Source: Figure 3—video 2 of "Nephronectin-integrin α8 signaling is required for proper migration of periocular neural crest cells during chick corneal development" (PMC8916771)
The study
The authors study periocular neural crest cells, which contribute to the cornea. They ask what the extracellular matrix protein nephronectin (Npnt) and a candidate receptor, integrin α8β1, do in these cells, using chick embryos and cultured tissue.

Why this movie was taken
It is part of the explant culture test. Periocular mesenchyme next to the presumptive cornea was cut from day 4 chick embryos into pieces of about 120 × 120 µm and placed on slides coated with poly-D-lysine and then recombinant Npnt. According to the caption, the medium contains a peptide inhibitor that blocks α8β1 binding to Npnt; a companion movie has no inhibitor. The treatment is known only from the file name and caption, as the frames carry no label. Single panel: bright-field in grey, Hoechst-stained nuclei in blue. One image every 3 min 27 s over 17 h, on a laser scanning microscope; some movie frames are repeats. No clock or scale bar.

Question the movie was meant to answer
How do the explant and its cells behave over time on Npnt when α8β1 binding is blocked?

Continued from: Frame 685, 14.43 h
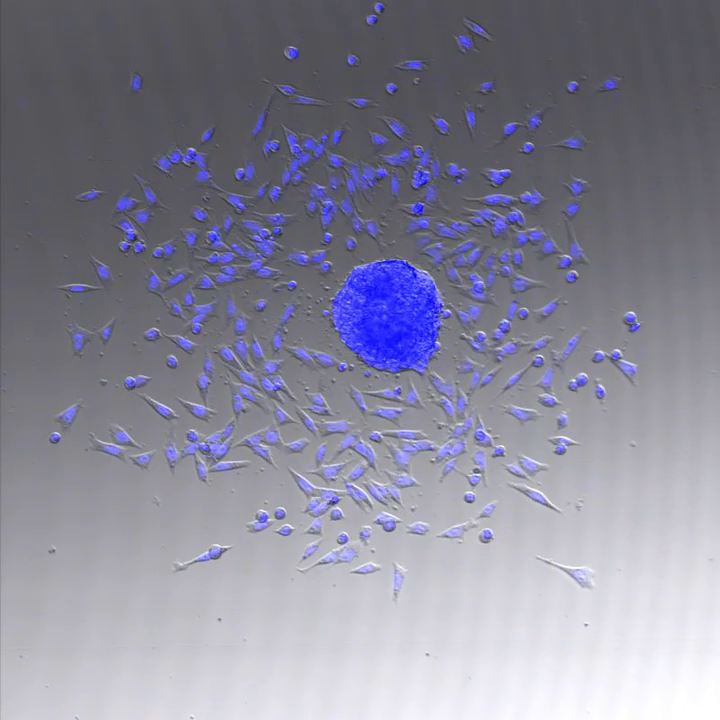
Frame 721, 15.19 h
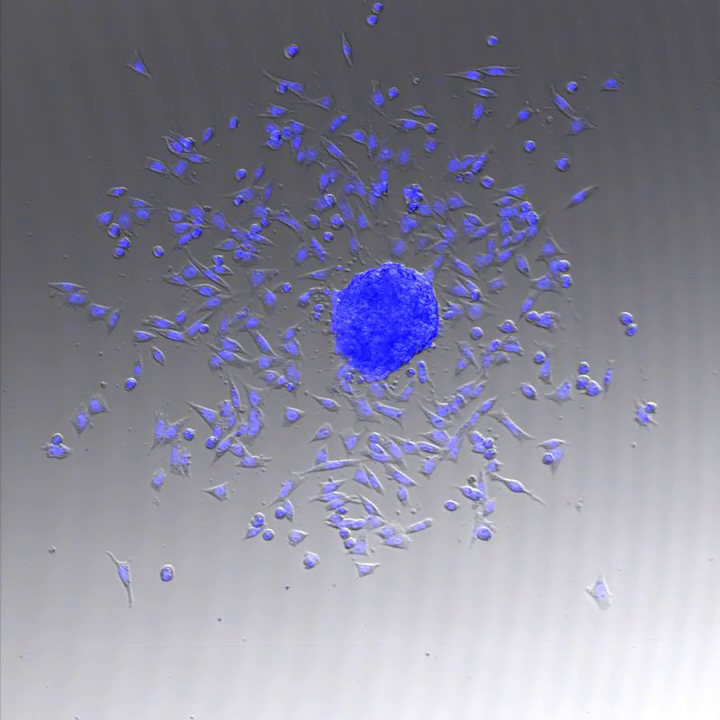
The core is nearly static in size and largely free, so its internal cohesion and few remaining contacts are close to balance. The lower right corner it kept at 14.43 h softens by about 14.7 h. Contacts then form or persist elsewhere: cells abut its lower border from about 14.8 h, and its upper right shoulder is drawn to a corner beside neighbouring cells by the end. Outgrowth cells probably pull on it there, but I see no clear stream leaving.

Beyond the lower left front, the touching pair separates. The stretched partner crawls outward from about 14.8 h, a thin bridge links the two by 14.95 h, and by 15.06 h it has parted, leaving a spindle and a round cell. Both cells were present well before, so this is loss of contact rather than division, and the spindle may have pulled itself free. Its counterpart on the lower right loses its long tail within about eight minutes, then creeps outward as a compact cell. Emigrants can thus still release their rear under the inhibitor, and upper leaders keep dispersing.

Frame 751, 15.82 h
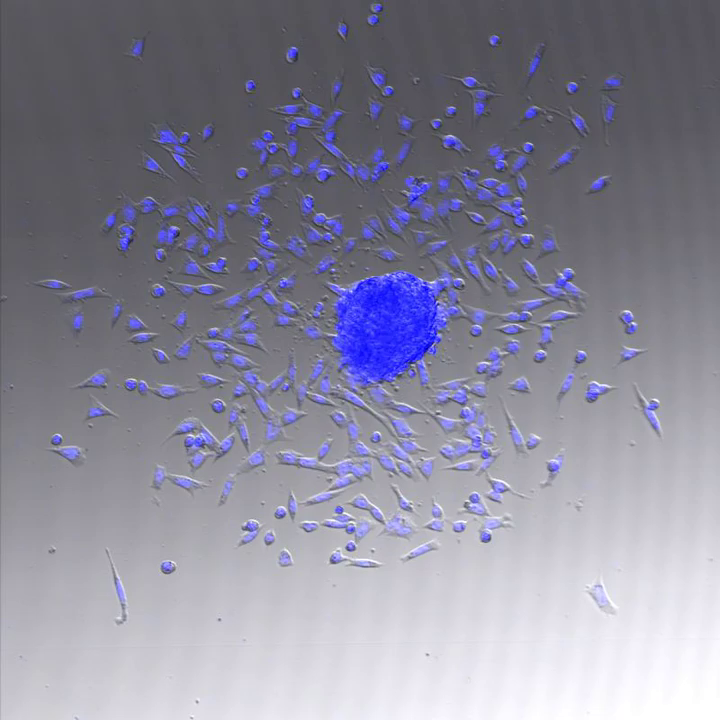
The core stays nearly constant in size while its contacts with the outgrowth turn over. The corner at its upper right shoulder lengthens into a spike by 15.29 h, then largely withdraws by 15.50 h. A small tip at the top replaces it until about 15.7 h, and a point at the upper left shoulder is drawn out by the end. From about 15.5 h short projections also roughen its flanks, so rim cells are still protruding, though I see no clear stream leaving. Contact formation and tether release thus seem roughly balanced.

Emigrants remain motile under the inhibitor. Two rounded, irregular outlying cells, one on each side, respread, each beside a cell that remains round; the right one becomes a spindle. The lower left spindle elongates and shifts its body outward, while the cell it parted from has stayed round since 15.06 h and hardly moves. Neighbouring cells thus keep very different grip for most of an hour. Below the core, long spindles align along the moat, while the lower front gains little.

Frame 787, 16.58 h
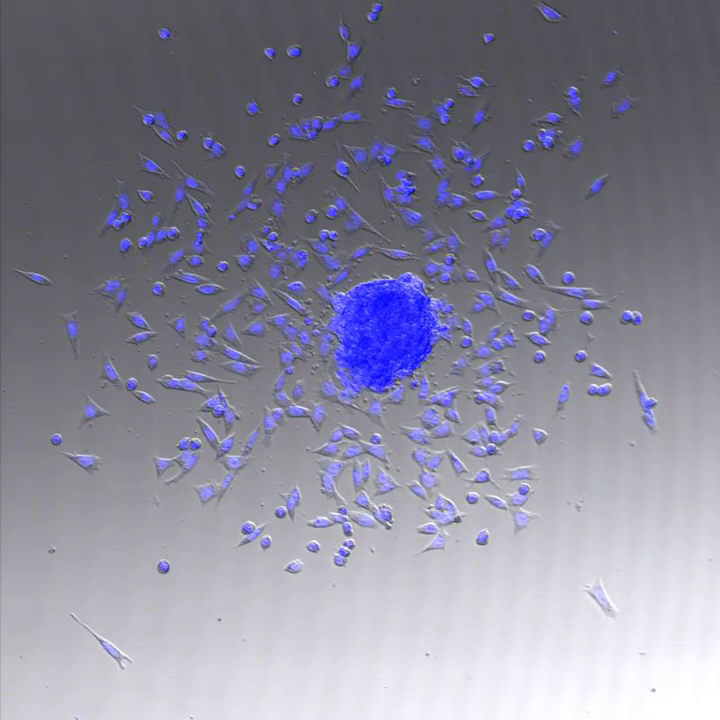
The core's rim cells are respreading while its bulk stays nearly constant in size, so emigration may be restarting locally. The point at the upper left shoulder relaxes by about 15.95 h. From about 16.2 h, thin, less densely nucleated margins widen there and along the right flank, and a small lobe rises at the upper right. These persist to the end, unlike the earlier transient spikes, and probably reflect protrusion regaining ground against cohesion, although I see no clear stream leaving. Below the core, the long aligned spindles give way to shorter, branched cells, several now close to its border, so the moat is partly refilling.

Under the inhibitor, outlying cells still cycle between grip and release. The lower left spindle shortens sharply by 16.07 h, respreads by 16.20 h in a new orientation and moves outward, ending with a forked front and a long tail. Its former neighbour remains round and in place. The lower right cell stays well spread but barely travels.

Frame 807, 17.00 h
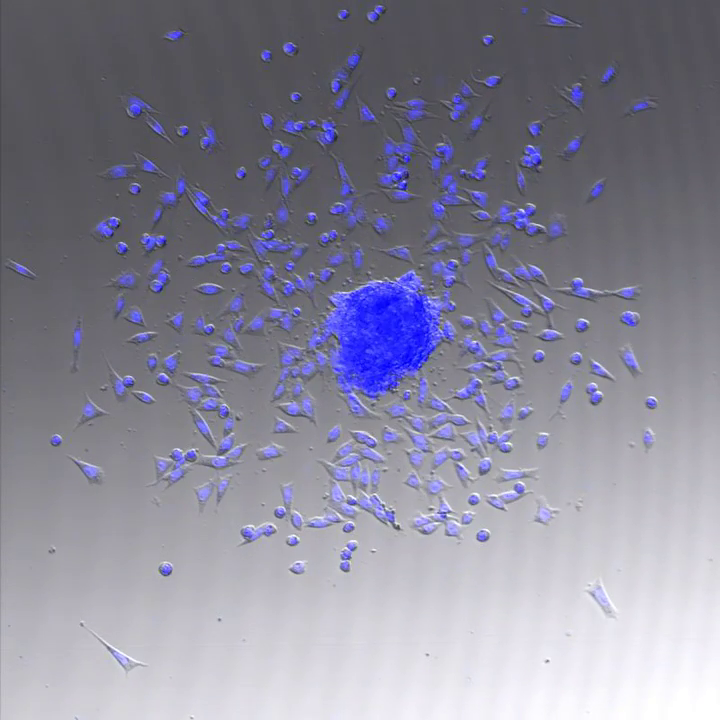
The core's rim keeps spreading while its bulk stays compact, so protrusion is gaining modestly on cohesion as the movie ends. The margin I described at 16.58 h persists: the upper left shoulder and left flank extend further as thin, sparsely nucleated tissue, and the upper right lobe sharpens into a point by about 16.8 h and holds. The footprint grows by only a few percent, and no stream leaves, so emigration has not clearly restarted.

Under the inhibitor, outlying cells still alternate between grip and release. On the right flank, a stretched group of three cells comes apart between about 16.7 and 16.85 h into a round cell, a short spindle and a larger cell displaced inward, which rounds and then respreads. Three cells were already clumped there before, so this is failing contact rather than division. The lower left spindle shifts its body and tail along the margin, while its former neighbour stays round and the lower right cell barely moves. Motility has thus lasted to the end of the movie. The companion movie without inhibitor also ends with motile and rounded cells, but its core stays broad and joined to its outgrowth. The clearest contrast is thus the core's retreat, though one explant of each cannot tie it to α8β1.

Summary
The periocular mesenchyme explant behaved as a balance between cell traction on the substrate and cohesion within the tissue. Despite the peptide, cells left the attached mound on all sides and formed a mostly connected sheet by about 2 h. Outward-pointing processes broke up its margin by 4 h, and by 6 h it was a looser network of spindle-shaped and branched cells. The core then recoiled: one flank drew back just before 6.1 h, other links failed in jumps between 7 and 11 h, and another two falls of about a fifth each after 13.2 h left a smooth, compact, almost free mass by 14.4 h. Its footprint, which had reached nearly three times its starting size, ended this phase below it. Actomyosin contraction and cohesion probably outdid its grip, and the number of separate nuclei outside it levelled off from about 12 h. The front advanced fastest in the first 2 h, then fairly steadily to about 12 h, and slowly after that. Single cells kept crawling, stalling, rounding and respreading, with less outward bias from about 9–10 h. Rounded cells became common by 14.4–17 h. From about 16.2 h the core's rim spread modestly again, without a clear stream of emigrants.

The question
The movie answers this partly. It clearly shows that, with the inhibitor reportedly present, the explant attaches, spreads and releases migratory cells (0–6 h), then the core compacts and largely detaches (6–14.4 h), while dispersed cells remain motile but increasingly round (14.4–17 h). The frames at 0, 7.72, 14.43 and 17.00 h show this sequence best. The companion movie without inhibitor helps with the comparison. Its front advances at much the same pace, slows late in the same way, and ends with a similar share of rounded cells, so none of these points to the block. Its core differs: it spreads until about 10 h, contracts only modestly, stays joined to its outgrowth and goes on supplying cells to the end, and its separate cells keep an outward bias for longer. The block could therefore weaken the core's grip on Npnt. However, this is one explant of each kind, and the companion starts about 1.7 times larger in area, which alone gives it more cells. Persistent migration here could reflect other integrins, incomplete block, poly-D-lysine or matrix deposited by the cells. The companion's clock runs from 2 h to about 17.5 h for the same number of images, so real intervals here may be about a tenth shorter than labelled.

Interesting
1. The core retracts in jumps after its tethers load, and the companion's does not collapse this way. Stored contractile tension that outdoes weak substrate grip would explain it. I am confident of the retraction, moderately of its cause, and unsure that the peptide is responsible. Replicate explants of matched size, laser-cutting tethers or inhibiting myosin II, with and without the peptide, would test it.

2. Rounded cells become common late, and several outliers round and respread without dividing. Splits that looked like division were touching cells parting. Similar late rounding without inhibitor argues against a specific effect of the block; unstable adhesion, mitosis, death or Hoechst phototoxicity shared by both cultures may add to it. I am confident of the rounding but not its cause. Phospho-histone H3, caspase and paxillin imaging, and less-illuminated controls, would separate these.

3. Spreading and travel are loosely coupled: some well-spread cells, including a touching pair, barely move, while a compact one creeps outward. Cells may differ in receptors, polarity, contacts or identity, since Hoechst marks all types. I am moderately sure, from few cells. Tracking, followed by staining the same cells for α8, other integrins and neural crest lineage, would test this.

